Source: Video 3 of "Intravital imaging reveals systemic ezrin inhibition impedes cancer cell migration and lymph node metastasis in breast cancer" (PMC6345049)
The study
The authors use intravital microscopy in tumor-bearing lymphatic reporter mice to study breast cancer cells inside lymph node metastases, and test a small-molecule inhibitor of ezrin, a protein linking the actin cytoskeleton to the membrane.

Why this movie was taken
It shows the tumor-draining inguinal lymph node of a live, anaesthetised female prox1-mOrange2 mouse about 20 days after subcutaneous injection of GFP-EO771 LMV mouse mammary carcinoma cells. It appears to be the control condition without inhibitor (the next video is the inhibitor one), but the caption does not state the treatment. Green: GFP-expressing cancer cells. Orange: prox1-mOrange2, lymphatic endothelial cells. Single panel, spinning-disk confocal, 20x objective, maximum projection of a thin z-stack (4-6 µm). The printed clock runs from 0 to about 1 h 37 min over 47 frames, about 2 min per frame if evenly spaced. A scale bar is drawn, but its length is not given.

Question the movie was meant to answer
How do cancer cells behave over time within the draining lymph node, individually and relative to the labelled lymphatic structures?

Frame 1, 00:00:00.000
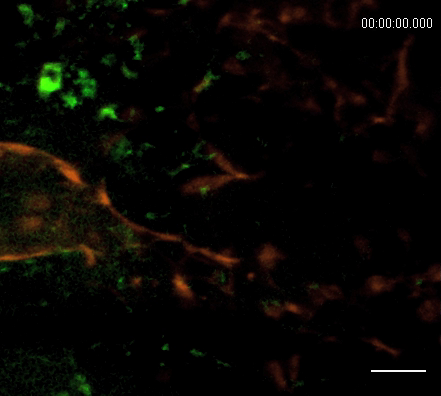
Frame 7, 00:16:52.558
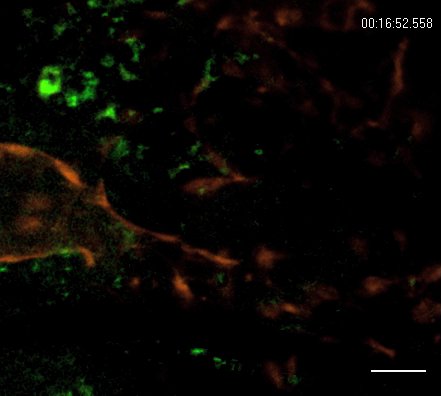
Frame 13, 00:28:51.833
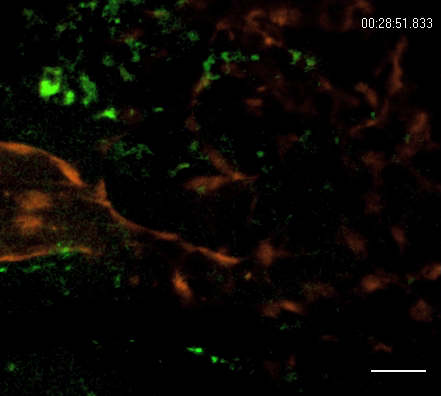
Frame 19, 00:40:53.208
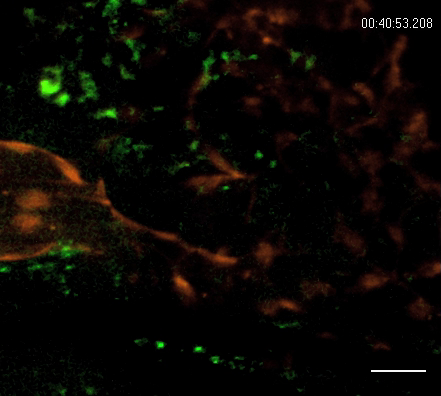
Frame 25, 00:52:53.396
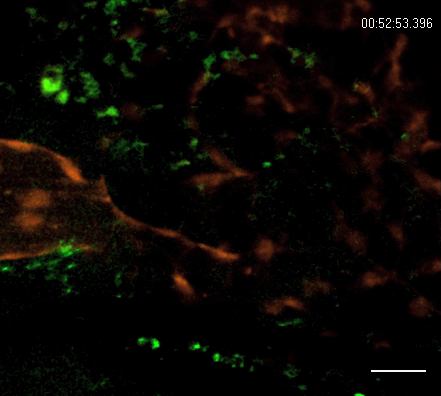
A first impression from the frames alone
GFP-positive bodies split into two groups by their signal in the mOrange channel. Frames: the compact cell group looks more mixed in the two channels, while the clump, lower row and moving cell look almost purely GFP. My earlier note gave a background-corrected ratio of about 0.35 against 0.2. Established knowledge: phagocytes and dying cells can have broad autofluorescence, and node macrophages can carry tumour-derived fluorescence. Inference: the parked group may include phagocytes or dying cells rather than intact tumour cells, so counting every GFP-positive body as a cancer cell could mix populations with different motility.

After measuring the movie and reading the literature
Green bodies differ in hue; identity unproven
Green bodies in this lymph-node movie do fall into two colour groups, but a few change group when orange signal around them changes, and the "mixed" colour is also what pure GFP cells show in the paper's culture movies, so colour here cannot tell tumour cells from phagocytes or dying cells.

If some green bodies in a metastatic node are scavengers that have eaten tumour cells, counting them as cancer cells would distort the motile fraction. The first reader suggested that a second colour might reveal them. The tests that would settle this (raw channels, macrophage or viability labels, reporter-free nodes) are not available.

The colour difference is seen. Objects form two hue groups, with red-to-green about 0.14 and 0.30, and 16 of 23 tracks stay in one. Bleed-through alone fails: at equal, unsaturated GFP the compact cell has about three times the red of row or clump. A compression simulation does not create the split. The low group sits on a red floor.

The groups are not wholly fixed. Of 8 bodies followed by hand, 4 changed. Both companions of the compact cell began pure green and crossed from about frame 10, as distant orange structures brightened. The irregular cell lost its red in frames 2-3 and regained it. One moving cell went from 0.13 to 0.23 on reaching a spot that was already orange, which is overlap. The other four did not change.

Several mixed bodies also follow remote orange from frame to frame, unlike the row, but that link weakens after frame 14: the round companion and irregular cell keep it against one reference, and none against the other. So a shared focus or channel effect is demonstrated mainly for the early frames.

Nor is 0.35 diagnostic. Pure GFP cells in culture, with no orange reporter, lie at 0.28-0.33 in 198 of 198 object-frames, and the other node movie centres on 0.33 with almost no low group. However, export colour handling may differ between files; the row's colour cannot arise from the conversion that fits the culture movies.

The compact cell is the exception. Its red image copies its green one on almost no surrounding red, and its red outlasts its green. A phagocyte, dying cell, photoconverted GFP or export colour could each give this. Exposure alone is unlikely, as the row does not redden. Parked is not the same as mixed: clump, row and corner cell are pure green.

The paper treats GFP bodies as cancer cells, and the text and figures viewed do not address colour. Macrophage capture of fluorescent tumour material in draining nodes is published.

Seen: a hue split in one movie, with four bodies changing group. Inferred, about even odds: display and overlap explain most of it. Untested: any phagocyte or dying cell.

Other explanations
R1. Phagocytes with tumour GFP, or autofluorescent/dying cells, about 22%. For: compact cell's own red pattern, stable group in 16 of 23 tracks, red outlasting green (G 137 to 57, R 46 to 28, G clipped early). Against: no label; 2 of 2 companions begin pure green; parked clump, row and corner cell are pure green. Untested.
R2. Light-driven green-to-red conversion or GFP bleaching, about 15%. For: ratio rises in all 4 parked mixed bodies; chemistry known (PMC7405548). Against: the row, bright from about frame 10, does not rise. Untested by dose.
R3. GFP bleed-through or saturation as sole cause, about 3%. Against: at equal unsaturated GFP (160-220), compact red is 58-72, row and clump 19-23.
R4. Real mOrange inside a green body, about 10%. For: right-hand body has an orange core and green rim. Against: it lies on an orange structure already there, so overlap is simpler; for compact, no separate orange pattern.
R5. Chroma compression as sole cause: not supported by simulation; true codec chain unknown.

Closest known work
Nearest opened: PMC4358226 (passages). Same: in live tumour-draining nodes, sinus macrophages capture tdTomato tumour material and are recognised by autofluorescence. Differs: melanoma, two-photon, no per-body ratio. Left as new: only a hue split in one exported movie, without identity. PMC6930078 (opened, passages): GFP melanoma and 4T1 cells contact Siglec1+ sinus macrophages; sections, not uptake. PMC7405548 (opened, passages): EGFP green-to-red conversion chemistry. PMC13193709 (abstract only): CD169+ skin macrophages ingest live tumour cells. PMC8995528 (abstract only): E0771 draining nodes, tumour antigens on follicular dendritic cells.

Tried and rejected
Haze as sole cause: rejected for the compact cell, supported for the one moving cell. Bleed-through or saturation alone: rejected by matched GFP bins. 4:2:0 clipping: simulated, does not create the split. Primary conversion gives (65,251) for pure green as in the culture movies but not the row's colour, so the main movie's chain is unresolved. Parked versus moving as the divider: rejected, since clump, row and corner cell are parked for long spells and pure green. My own first claim that group membership is generally unstable: narrowed, as 16 of 23 tracks are stable and the link to remote orange weakens after frame 14. Orange-core right-hand body as a double-positive cell: not separable from overlap.

